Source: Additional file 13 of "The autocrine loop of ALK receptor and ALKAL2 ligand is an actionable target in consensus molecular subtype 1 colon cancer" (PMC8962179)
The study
The authors test what the receptor tyrosine kinase ALK does in human colorectal cancer of different molecular subtypes, using ALK inhibitors such as crizotinib on cell lines, spheroids, patient-derived organoids and mice.

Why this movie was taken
It is one of six live-imaging movies (Additional files 10 to 15) of spheroid cultures, most likely LoVo cells (subtype CMS1). Cells were seeded in 96-well plates over a layer of 0.6% agar, so that they grow in suspension, and imaged in an IncuCyte S3. Grey is bright field. Green is a fluorescent reagent added at seeding: either Cytotox Green, which reports cytotoxicity, or Caspase-3/7 Green, which reports apoptosis; which one is not stated for this file. Whether the well is an untreated control or received crizotinib (50 to 1000 nM were used) is also not stated. Single panel, 1.75 x 1.29 mm; scale bar 400 µm. The printed clock runs from 0 to 7 d 16 h, with frames about 4 h apart.

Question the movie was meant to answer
How do the size and arrangement of the cells change over time in this culture, and how much green signal appears, when and where?

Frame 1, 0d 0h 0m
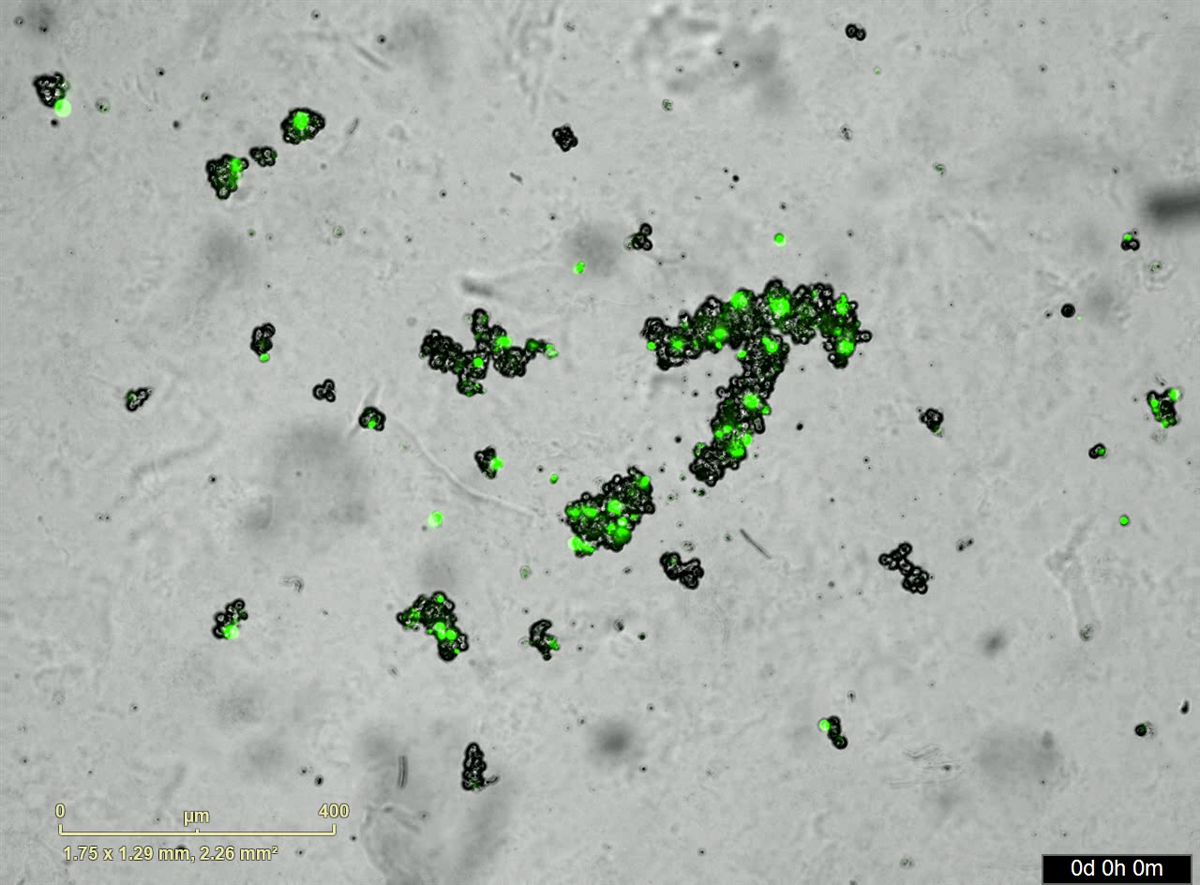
These are probably LoVo colorectal carcinoma cells, kept in suspension because agar gives their integrins nothing to grip. Normal gut epithelial cells deprived of matrix die by anoikis; carcinoma cells often survive by binding one another, classically through E-cadherin, then contracting and proliferating into a compact spheroid. Survival signalling from receptor tyrosine kinases, through PI3K-AKT and MAPK, can support this, and the study asks whether ALK contributes and whether crizotinib removes that support. The reporter marks dying cells, either by entering through leaky membranes and binding DNA (Cytotox) or by being cleaved by executioner caspases (Caspase-3/7), so it cannot yet tell us the mode of death.

At the start, the cells have gathered but not compacted. They range from singles and small clumps to a branched aggregate about 300 µm across, in which individual round cells of roughly 15 µm still stand out along a knobbly edge, so cell-cell contacts are probably still loose. Death is already present: bright single cells or small groups are scattered through the larger aggregates, and a few positive cells lie alone, while several small clumps have almost none. Signal this early most likely reflects damage from detachment and seeding rather than slow drug action, although the treatment is unknown.

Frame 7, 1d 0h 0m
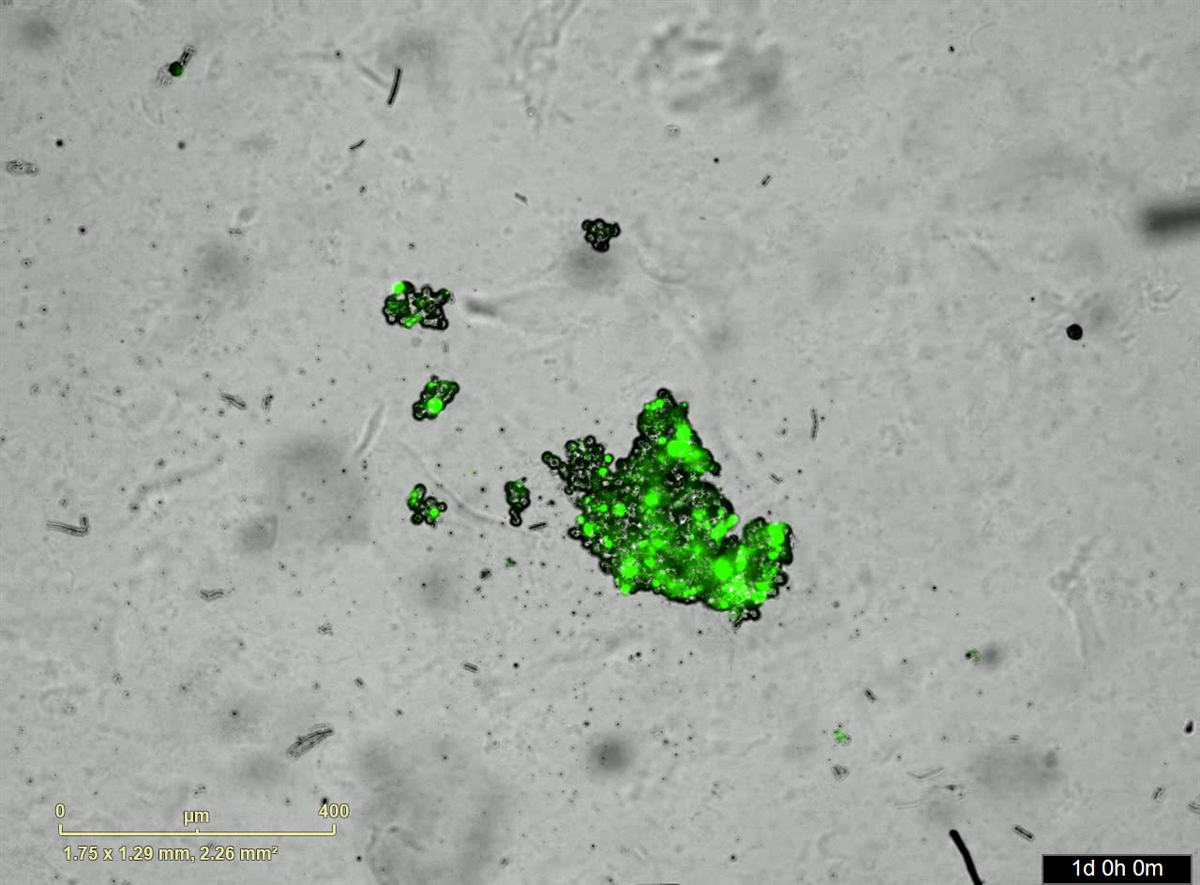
The cells are consolidating by collision and adhesion, but the resulting mass has not become a tight spheroid. Within 4 h the separate large aggregates begin joining into one body with an internal gap. That gap narrows and closes by about 16 h, leaving an irregular mass roughly 350 µm across by 24 h. With little grip on agar, the clumps are probably brought together by fluid movement and settling rather than by crawling, then held by cell-cell adhesion. Most small clumps have merged or drifted out of view, so the greater size need not mean proliferation.

Rounded cells still project from the edge, suggesting weak junctions or little actomyosin contraction. The death reporter now fills broad patches, strongest along one flank, with a diffuse signal between bright cells. Death has very probably increased: the reporter summed over all cells in view rises by about three quarters while the area those cells cover falls, so merging of cells that were already dying cannot explain it alone. The patches reach the margin, so oxygen or nutrient shortage in a core is not the obvious cause.

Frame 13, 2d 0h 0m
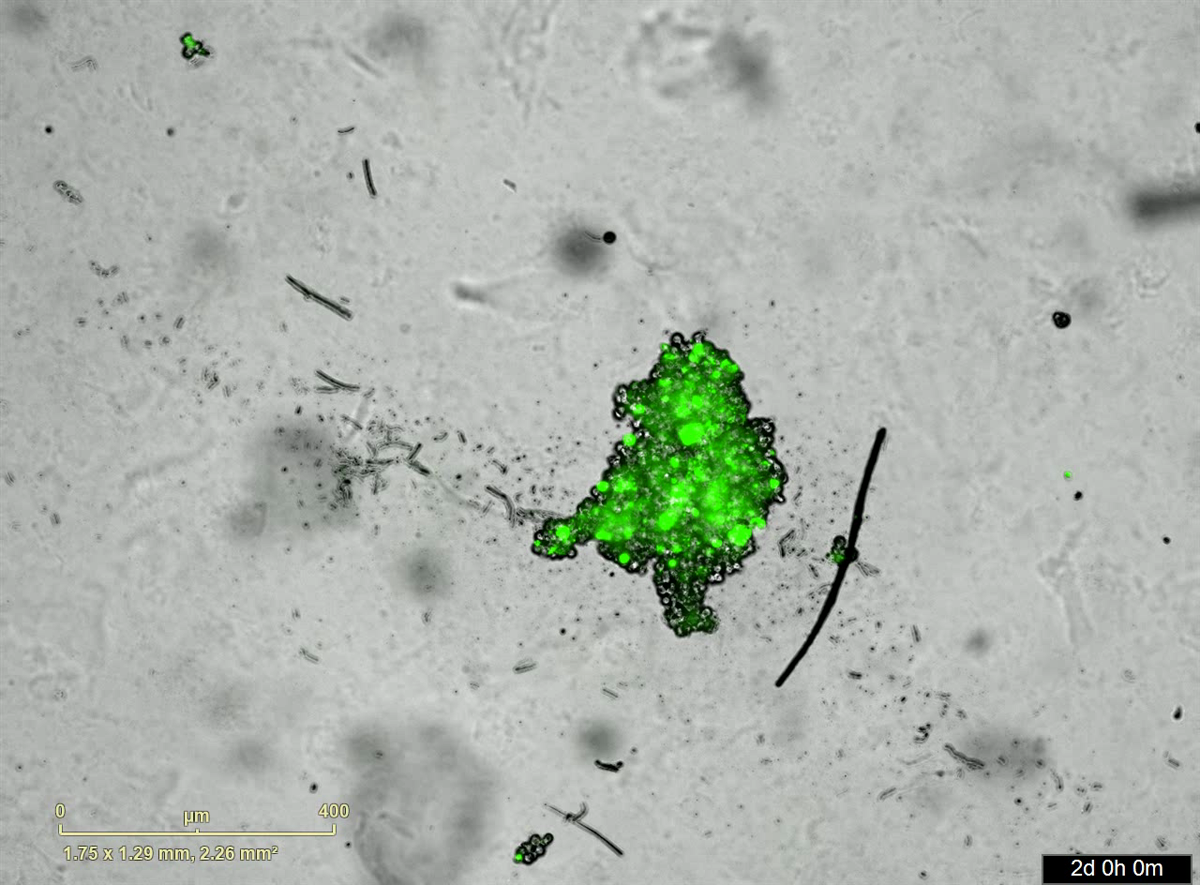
The mass behaves as one cohesive but poorly compacted tissue. Between frames it shifts by up to several hundred micrometres and turns without breaking up, so its cell-cell bonds withstand whatever carries it, probably fluid movement. The neighbouring clumps disappear one after another, and some have probably been captured: a small clump abuts its edge by 1d 4h, and narrow cell-covered arms still project at 2d. Such arms would be expected to be drawn in if adhesion and cortical tension were strong. The body is now about 440 µm in its longest dimension. Its projected area rises by about 30% over the day, in small steps rather than jumps, and capture of every clump in view at 24 h would barely account for this, so proliferation has probably begun, although turning and flattening could contribute.

The death reporter has spread through most of the interior as a diffuse signal around bright foci, some larger than one cell and probably groups of dying cells. Many edge cells and much of the lower arm remain weakly labelled, so viable cells may persist there. This pattern makes a contribution from poor core supply more plausible than at 24 h, although the thicker centre also stacks more signal.

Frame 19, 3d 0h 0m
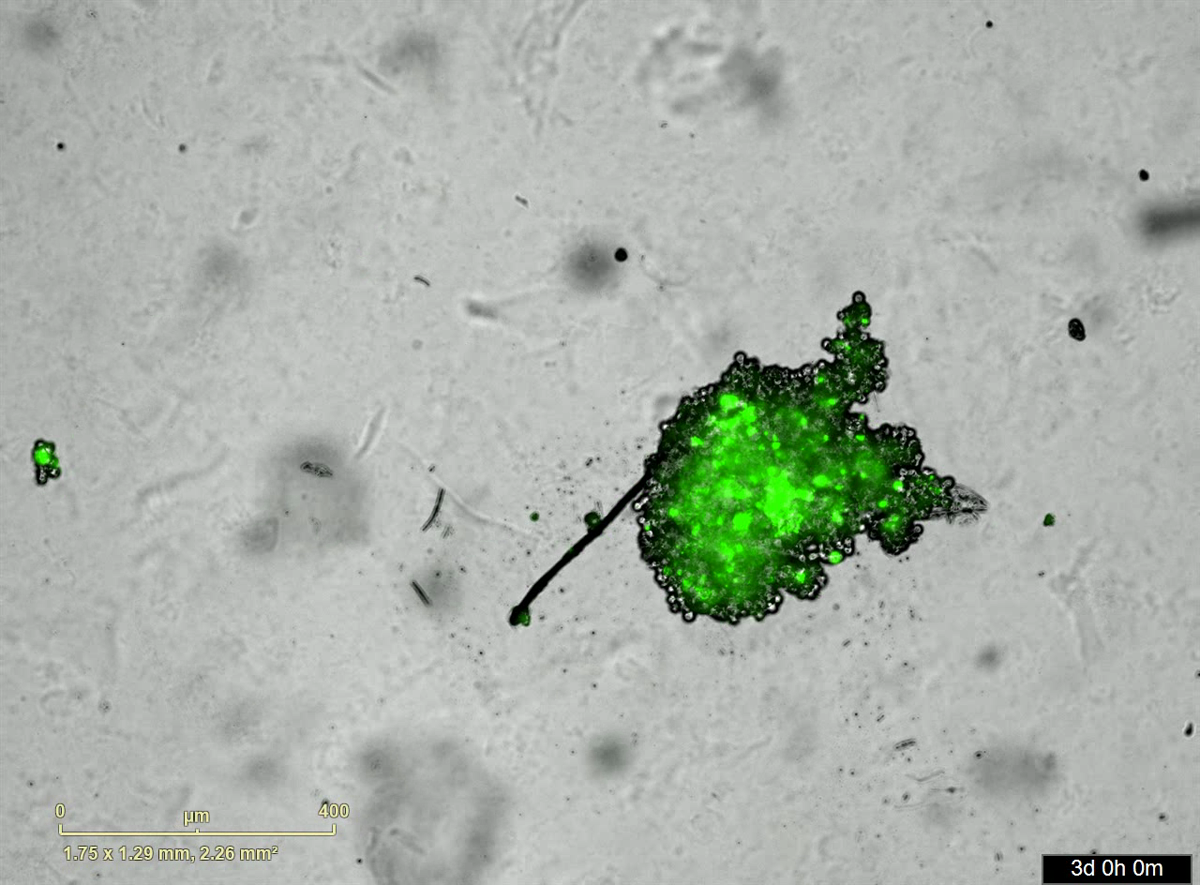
The aggregate is now probably growing as well as holding together, with the least labelled cells at its surface. Its projected outline has clearly enlarged, reaching about 530 µm including an arm, while the clumps still seen nearby are too small to account for much of that. From 2d 12h a fibre stuck to one side and the arms on the other turn together, mostly in the plane of view. Tumbling therefore explains the later enlargement less well, although flattening remains possible.

The body has rounded on the side away from the arms, which suggests some compaction by adhesion and cortical tension, but the arms persist and the surface remains cobbled.

The death reporter stays strongest inside and has not overtaken the rim, where a more continuous band of weakly labelled cells now lies. Proliferation outside a poorly supplied interior would fit; in other spheroids of this size, diffusion often limits core survival. Greater central thickness still exaggerates the contrast, and the treatment cannot be inferred.

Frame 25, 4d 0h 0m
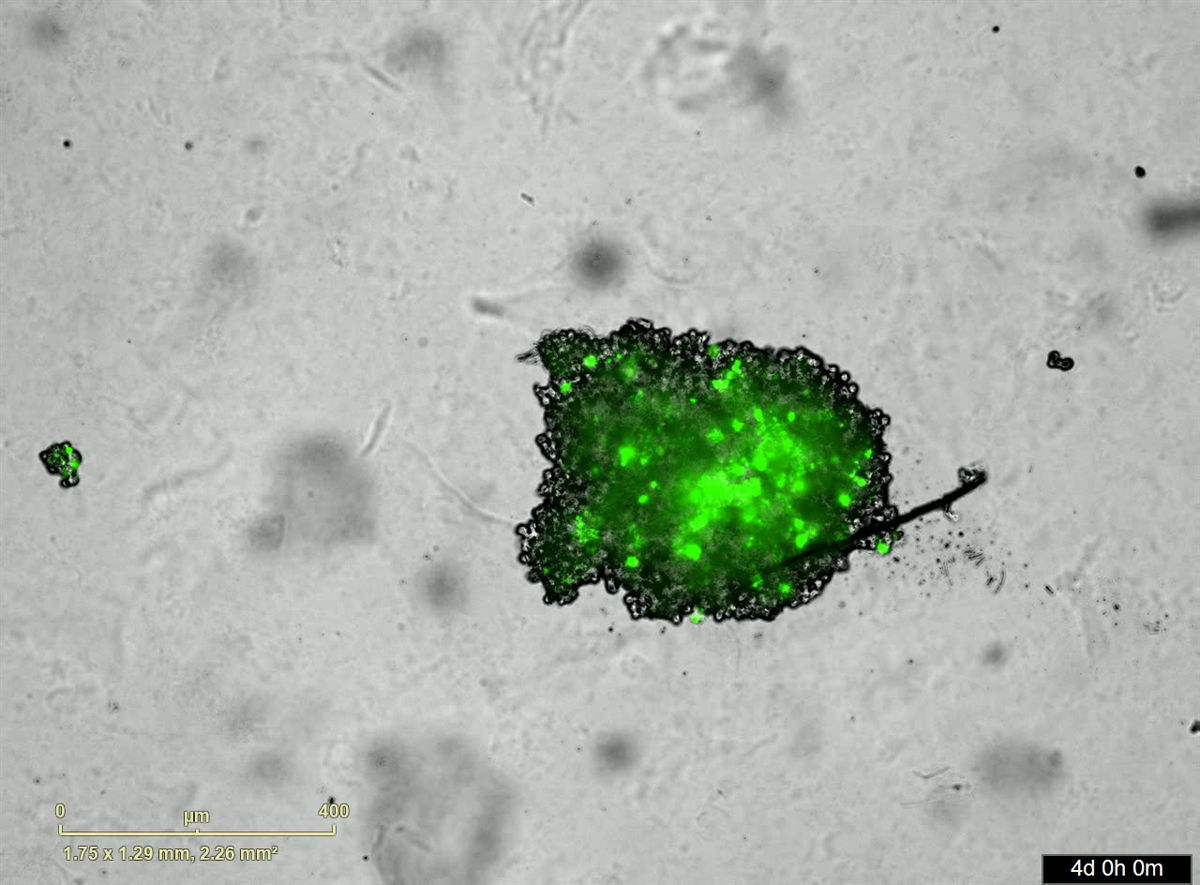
The aggregate is now very probably growing by proliferation, and growth is outpacing the accumulation of visible death. Its projected area rises by roughly 40-50% without visible capture of large clumps, and its length reaches about 540 µm. The narrow arms broaden into stubby lobes and the gap between them largely fills, probably through cell division, with adhesion and tissue tension drawing the lobes together. By 3d 16h the body stops turning much, yet remains broad. The attached fibre increasingly overlaps the expanding mass, and an isolated clump nearby also appears to enlarge with mostly weakly labelled cells.

The rim and newly filled side are weakly labelled, while bright foci stay concentrated in the older body, off-centre toward the fibre. That weakens simple core starvation as the explanation, since the bright zone has not widened with the mass; some signal may be retained by cells that died earlier. Survival signalling evidently still supports many cells here, but whether through ALK, or despite crizotinib, cannot be told.

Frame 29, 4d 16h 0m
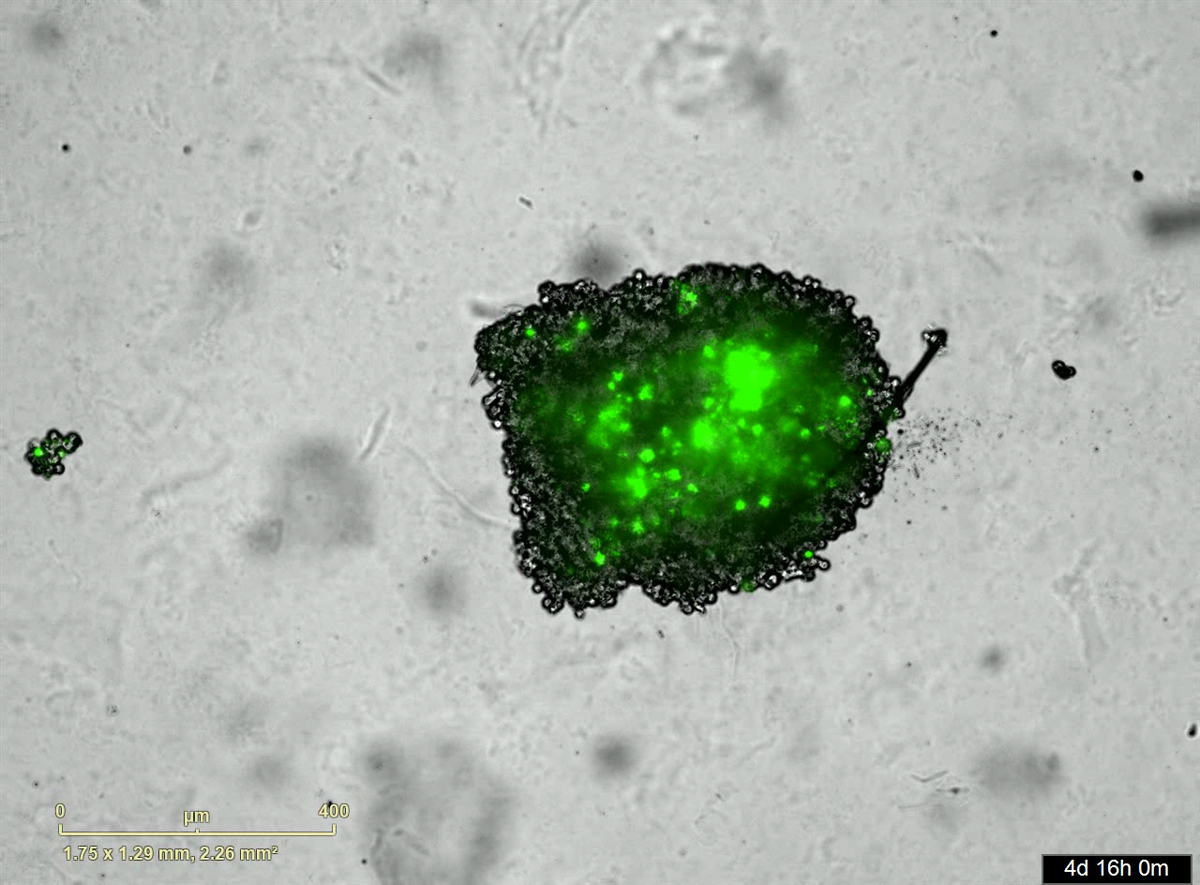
The aggregate keeps growing, probably by division in its outer cells. Its projected area rises by roughly a third, to about 620 by 510 µm, and it captures no clump large enough to explain that. The cells nearly fill the hollow between the two lobes, so one flank is now almost straight, but a shallow notch and a cobbled surface persist, so compaction still lags behind growth.

Death stays inside this expanding shell. The weakly labelled rim thickens and the lobes lose most of their diffuse signal, while the brightest region changes from a diagonal patch into one dense focus, about 80 µm across, by 4d 12h. Dying cells or their remnants may be packed together or displaced by tissue flow there; local new death is also possible. The attached fibre pivots over the same period, so slight turning may have stacked labelled cells along the line of sight. The focus is therefore not firm evidence of a necrotic core, and a supply limit would still need a more even centre.

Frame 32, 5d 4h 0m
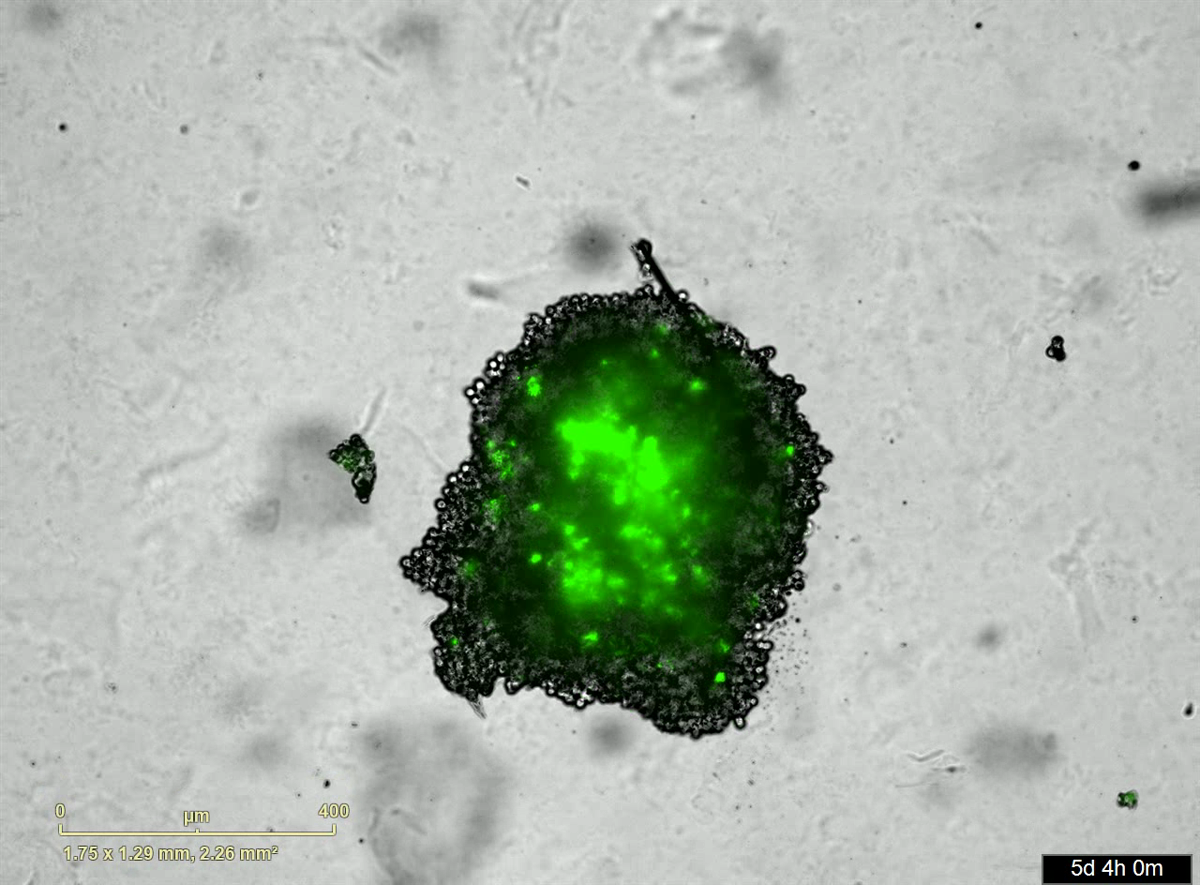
The aggregate keeps growing, and it now turns as one body, showing how firmly its cells are bonded. Its projected area rises by roughly 15-20%. Between 5d 0h and 5d 4h it swings by about 60°, carrying the fibre and both lobes with it; a neighbouring clump is swept some 400 µm toward it over the same 4 h but has not joined, so fluid movement probably drives both. The growing lobes still jut out with a notch between two of them, so compaction is not keeping up.

The death reporter broadens before the swing: by 5d 0h the compact focus has become part of a longer, patchier zone. The same two patches then rotate with the tissue, so they are embedded regions rather than an effect of viewing angle. Further death inside, or dispersal of already labelled remnants, could explain the spread. A weakly labelled rim now encloses the zone on all sides, making supply limitation somewhat more plausible, though the brightest band remains off-centre.

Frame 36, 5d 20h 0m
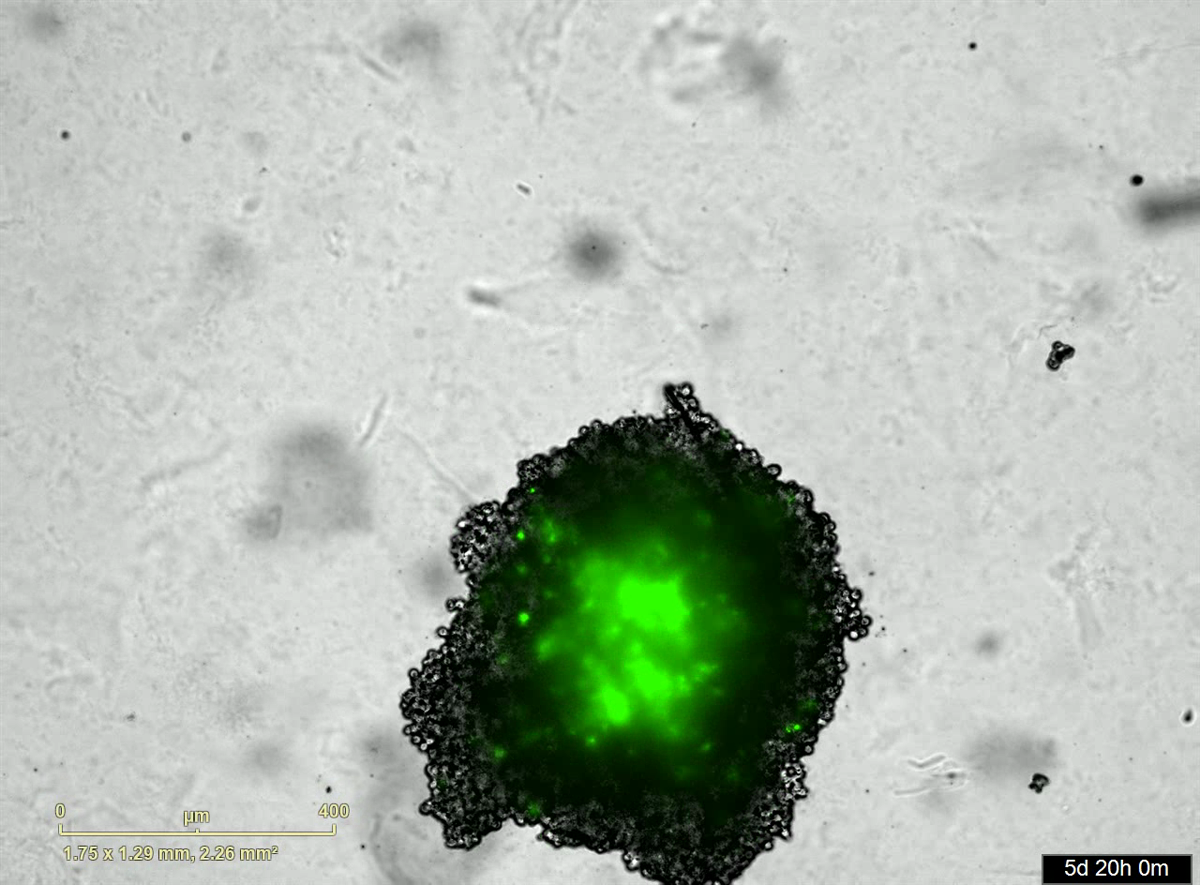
The aggregate is still growing, mainly by proliferation, while total death signal stops rising. It is now roughly 680 µm wide and at least 730 µm long, its area up by at least 15%, and its lower edge leaves the field when it drifts nearly 200 µm after 5d 16h. The neighbouring clump is captured by 5d 8h: its reporter-speckled cells form a bump on the facing flank, which by 5d 12h has sunk almost flush, probably through adhesion and tissue tension. A rounded, weakly labelled lobe then bulges beside it, more likely host cells dividing than the clump itself, which is only about 1% of the aggregate's area. Surface cells also advance along the fibre, yet the outline stays lobed, so compaction still lags.

The two patches of death reporter join into one compact zone, about 250 by 270 µm at its brightest, while isolated foci nearer the edge become fewer or dimmer. The summed signal stays within about 5%, so already labelled remnants are probably gathering, or blurring under thicker tissue, rather than many new cells dying. The weakly labelled shell deepens from about 120 to 155 µm. In spheroids of another colorectal line, DLD-1, oxygen reaches the centre only up to a radius of about 230 µm [PMC3899881], so a supply-limited core is plausible here, but its death is not visibly advancing.

